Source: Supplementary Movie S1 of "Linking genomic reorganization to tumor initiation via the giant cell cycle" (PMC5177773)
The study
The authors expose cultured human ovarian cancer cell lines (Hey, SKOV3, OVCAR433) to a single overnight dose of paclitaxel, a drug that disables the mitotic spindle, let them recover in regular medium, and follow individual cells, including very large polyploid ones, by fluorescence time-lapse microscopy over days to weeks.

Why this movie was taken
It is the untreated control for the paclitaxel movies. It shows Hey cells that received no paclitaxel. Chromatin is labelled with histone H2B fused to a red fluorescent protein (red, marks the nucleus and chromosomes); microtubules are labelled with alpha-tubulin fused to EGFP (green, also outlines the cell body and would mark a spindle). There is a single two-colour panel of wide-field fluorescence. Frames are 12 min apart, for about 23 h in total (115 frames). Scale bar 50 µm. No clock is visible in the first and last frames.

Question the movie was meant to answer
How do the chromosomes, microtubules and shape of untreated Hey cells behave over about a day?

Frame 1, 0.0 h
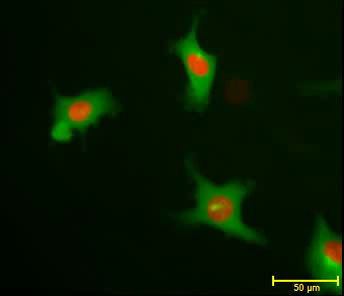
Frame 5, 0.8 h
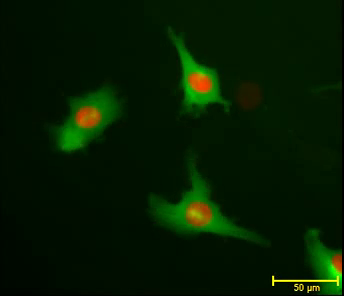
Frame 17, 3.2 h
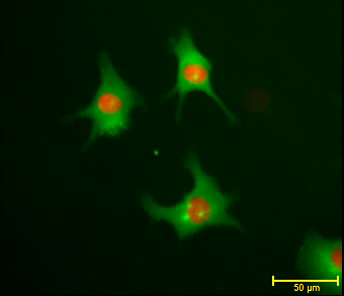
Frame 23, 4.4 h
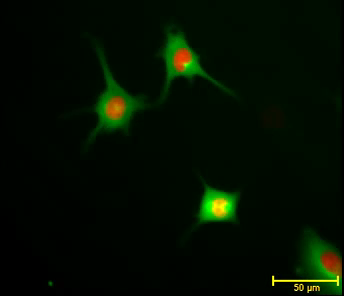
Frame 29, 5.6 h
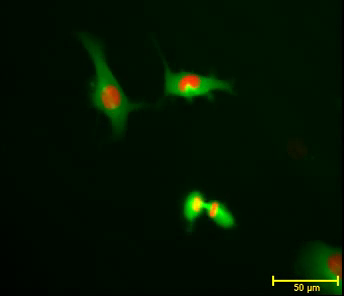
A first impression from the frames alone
A granular, H2B-free lobe recurs before, during and after mitosis and ends up at a non-sister cell. Seen: the left cell carries an H2B-free lobe at 0 h and a granular one at 1.8-3.8 h. A ruffled patch lies on its side at 6.5-7.1 h, a hazy one beside the round mitotic cell from 8.5 h, and a clear lobe from 10.7 h. Only the upper daughter inherits it. From 17.8 to 23.0 h it stays roughly in place while the nuclei move away, and by 21.6-23.0 h it lies between that daughter and the left first daughter, appearing joined to the latter. The notes call it bleb, lobe and ruffled edge at different times and never treat it as one structure. Inference: it may be a poorly retractable cytoplasmic domain, an anucleate fragment anchored to the substrate, or material being handed to a non-sister. Continuity between about 4 and 6 h is the weakest link; repeated independent ruffling is the main alternative.

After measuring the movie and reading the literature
A resorbed ruffle, then a second cell-edge lobe
In one untreated cancer cell a granular bump is drawn back in before a second one forms on another side, stays through cell division and is kept by one daughter; no hand-over to a neighbouring cell is shown.

What cannot be tested comes first. Whether these bumps are ruffles or blebs, whether they share material, and whether any reaches a neighbour would need membrane or actin labels and photoconversion. The movie has neither.

The first reader proposed one granular, chromatin-free lobe that accompanies the left founder through division and ends at a non-sister. The pieces are there in this one cell. The single structure is not.

The first lobe sits at the lower left and bottom and shrinks into the cell by frames 23-26: tubulin in that sector falls from 1.6-1.7 times the annulus mean to about 1.0, a ratio unaffected by the simultaneous display change. Blebs are then seen on the left flank from frames 27-28. This is a break in 1 of 3 transitions. Left-flank texture and peak counts do not mark a new start; those measures also respond to smooth edges, so faint earlier bumps remain possible.

The fringe persists as a dim skirt while the cell is round. It covers 292-475 px, against 79-104 px of round glow and 0-17 px in the other two founders, so it is present in 1 of 3. Around frames 53-57 it changes quickly into an upper lobe. Consecutive masks overlap throughout, although only by 0.26-0.45 at the fastest steps. Skirt and lobe may therefore be the same material or successive bulges; I cannot choose.

One of two daughters keeps the lobe, with beads beside both. It is not fixed in place: it moves about 30 um between frames 89 and 109. Near the end the upper daughter leaves and the left first daughter moves over the remnant. Joining is not shown, because plain overlap of the two cells gives the same path intensity.

Granular ruffles come and go on untreated Hey cells in S8, which also shows a one-sided protrusion in one mitosis; S2 shows lobes at mitotic exit in one mitosis; S5A shows nothing comparable. The paper does not mention the lobe in its movie text, Figures 2 and 3 or supplements. The nearest opened paper, PMC7614879, describes residual tethers and asymmetric respreading.

The skirted cell stayed rounded about 4 h (frames 42-61), against about 1 h in the two others. In one cell this is an association; cause is untested.

Verdict: ordinary edge activity, with an imperfectly retracted flank after frame 27. No transfer is shown.

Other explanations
Probabilities b and the independent-event version divide the main explanation; they are not exclusive of it.
(a) One domain for the whole 23 h: for, non-discriminating left-flank measures; against, loss of the bottom lobe by frames 23-26; about 5%.
(b) One domain only from about frame 27 to the end, retained by one daughter: for, unbroken mask overlap in frames 42-61 and same side; against, overlap drops to 0.26-0.45 at frames 55-60, and the cell body is saturated; about 45%.
(c) Independent skirt, blebs and tail after frame 27: for, the fast changes at 53-60; against, no gap; about 45%.
(d) Anucleate fragment anchored to the substrate: against, about 30 um movement and a visible link to the upper daughter; about 4%.
(e) Hand-over to the left first daughter: for, the link to the upper daughter thins (99 to 49); against, equal path intensity in plain overlap, and the movie ends; about 4%.
(f) Focus, display or splice artefact: display does change at frame 23, but structures run through consecutive frames; about 3%.

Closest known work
Nearest opened: PMC7614879 (opened, passages). Same: rounded cells stay tethered by retraction fibres, daughters respread along them, and in Ras-activated cells 37% respread asymmetrically. Differs: thin fibres in MCF10A, not a broad granular skirt in Hey cells. Left as new: only that such a skirt was retained on one side in one cell.
PMC6395754 (opened, passages): raised cortical tension delays anaphase (36.5 against 21.5 min); engineered DIAPH1 mutants, no lobe.
PMC6837525 (opened, passages): cytoplasm transfer by filopodium-sized projections, with permanent organelle labels; much smaller carriers, transfer demonstrated.
Not opened, abstracts only: PMC6391022 (blebs occur in spreading and cytokinesis), PMC8490981 (cortex lost from poles at mitotic exit), PMC9786993 (migrasomes on retraction fibres, not lobes).

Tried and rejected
My first draft called all stages separate events; the mask-overlap test does not support that after frame 42, so the claim is narrowed to 1 of 3 transitions. Left-flank texture and peak counts went against, or failed to show, a new start at 27-28; neither discriminates. The raw sector skirt test partly overlapped between cells; area and extent separate them. Path intensity cannot separate overlap from union. No certain drift reference. Dark areas in tubulin at frames 29-39: one nucleus in red, not binucleate. Title/abstract searches found no report of a lobe passed to a non-sister after mitosis.

